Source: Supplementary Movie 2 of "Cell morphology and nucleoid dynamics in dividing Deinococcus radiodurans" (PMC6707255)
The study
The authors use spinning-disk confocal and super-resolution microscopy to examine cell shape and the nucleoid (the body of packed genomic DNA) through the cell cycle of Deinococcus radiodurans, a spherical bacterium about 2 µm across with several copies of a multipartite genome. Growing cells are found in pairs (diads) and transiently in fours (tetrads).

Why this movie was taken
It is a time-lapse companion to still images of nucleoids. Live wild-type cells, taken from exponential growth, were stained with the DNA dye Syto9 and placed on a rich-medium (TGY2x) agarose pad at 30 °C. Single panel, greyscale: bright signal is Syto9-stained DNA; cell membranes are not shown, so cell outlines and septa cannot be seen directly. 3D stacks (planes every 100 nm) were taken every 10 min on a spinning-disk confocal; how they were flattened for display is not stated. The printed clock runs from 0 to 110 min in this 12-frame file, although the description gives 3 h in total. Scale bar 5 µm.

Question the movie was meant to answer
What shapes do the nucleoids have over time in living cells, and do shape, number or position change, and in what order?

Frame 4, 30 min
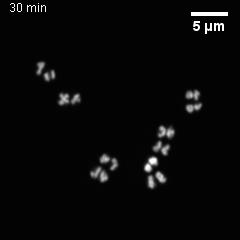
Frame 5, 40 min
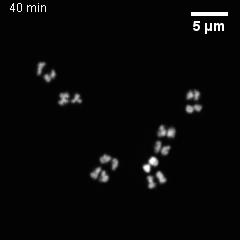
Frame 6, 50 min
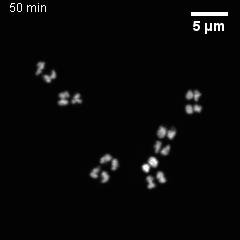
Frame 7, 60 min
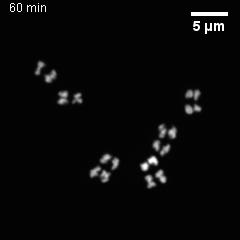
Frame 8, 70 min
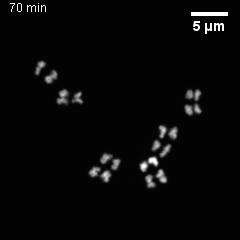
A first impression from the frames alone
An apparent early split closes again and later becomes four-armed. Seen: two slim rods with a clear dip between them (30 min) become a V (40-50 min), then a two-lobed body with almost no dip (60 min), then a four-armed form (80 min). The image did not blur over this time, so defocus is an unlikely cause. Inference: shares remain linked and can recoil, so a gap in DNA signal is not a commitment point. It also means rod pair to cross is possible, the reverse of the cross to bars order in the neighbouring diad. Rotation of a ring or U-shaped nucleoid in the flattened view is the main alternative.

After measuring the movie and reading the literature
A brief gap in a ring-stage bacterial nucleoid
In one cell of one movie the packed DNA briefly looks like two parallel bars and then becomes one body again, but its two halves do not move back together as the gap fills, so it fits the known opening and rearranging of a ring of DNA better than a separation that sprang back.

What cannot be tested here comes first: no z-stack, membrane or locus label is available, so neither hidden continuity nor the identity of the two lobes can be settled.

The reader saw something real, in 1 of 20 nucleoids. The lower nucleoid of the upper-left pair goes from a rounded body to two parallel bars at 30 min, a V at 40-50 min, a nearly continuous two-lobed body at 60-70 min and a branched form from 80 min. Signal joining the lobes, relative to the weaker lobe, runs 0.85, 0.39, 0.64, 0.75, 1.00, 0.94, 0.90 from 20 to 80 min. None of the other 19 falls to 0.5 and refills by 0.25; the sibling comes closest (0.41 to 0.63). The deepest value is one frame, the sharpest for this nucleoid, and the sibling sharpens too, so its exact depth is uncertain.

The proposed meaning is not supported. Shares that recoil should come back together as the gap closes. Lobe separation is 0.88, 0.91, 0.93, 0.91, 0.99 µm from 30 to 70 min, and a fit-free measure agrees (0.83, 0.88, 0.92, 0.88, 0.95). The dip at 60 min is under a third of a pixel and stays above the 30-min value. Movement in depth is not measured. Bulk dye gives no ground for calling the lobes sister shares.

The paper describes a path that fits: rings, sometimes squares with bright corners, open into crescents, stretch into rods parallel to the old septum, then branch (Fig. 3). Fig. 5a already pictures nucleoids as two parallel bars. Here the body ends at 84-88 degrees to the pair axis. Movie 3 shows ring, U, rod and branched forms with a side gap that reopens. Milder dips that refill occur in 9 of 18 objects in Movie 3 and 4 of 26 in Movie 5, but none as deep, 0 of 44.

A uniform ring or U merely turning does not reproduce the depth in a simulated maximum projection (about 0.60 at lowest). A ring with DNA three to five times thinner in two places does (0.3-0.5). That unevenness is inferred.

Evidence against my reading remains: no link is resolved at 30 min (excess 4% of peak), and the V opens toward the sibling, opposite to the published crescent rule.

Nearest work is the source paper. What is left as new is one transient two-bar view in one cell: a caution against reading a dark midline as separation. Searches found no report of such a gap closing. Raw stacks at 20-60 min would settle it.

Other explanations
A. Uniform rigid ring or U merely turning (about 10% as sole cause). For: paper says nucleoids rotate; poor Z resolution. Against: simulated maximum projection stays at about 0.60 or above; only a single steeply tilted plane reaches 0.38-0.42. Flattening method not found.
B. Two separated but linked shares that rejoin (about 7%). For: no resolved bridge at 30 min (4%); in-plane separate rods simulate a deep gap; a sub-pixel dip in separation at 60 min. Against: no net return in projection; compact early stage. Bulk dye cannot identify sister shares, so this is untestable here.
C. Focus, sharpening or compression exaggerates one frame (about 8%). For: sharpest frame, sibling also sharpens. Against: gap persists in three frames (0.39, 0.64, 0.75) while sharpness stays higher than before.
D. Order reversed (cross after bars): not shown. A branched form after a rod-like form is the published order.

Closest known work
PMC6707255 (source, opened): nearest. Same movie, same ordered shape changes, reorganisation within minutes, two-bar nucleoids in Fig. 5a. Left as new: only that, in 1 nucleoid, a two-bar view preceded a near-continuous one.
PMC9764985 (D. radiodurans FtsK, passages opened): Syto9 time-lapse, nucleoid divides into two daughter toroids; no gap refilling in passages read.
PMC3749930 (E. coli SeqA, passages opened): linked sister regions delay an abrupt change to a two-lobed nucleoid; analogous to the linkage idea, no reversal in passages read.
PMC1079854 (ring-like nucleoids, abstract only).

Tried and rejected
Recoil: two separation measures plus major axis show no net return, with a sub-pixel dip at 60 min (19, 26, 38). Real DNA bridge at 30 min: not resolved (26). Uniform ring/U tilt: insufficient (20). Uneven ring: sufficient in simulation with an assumed PSF (38). Focus and bleaching: partly tested; the sibling also sharpens (5, 6). First main-movie segmentation merged pairs and was replaced (13, then 26). Axis columns of a check discarded. Frame-shift output of a check was truncated and not used.

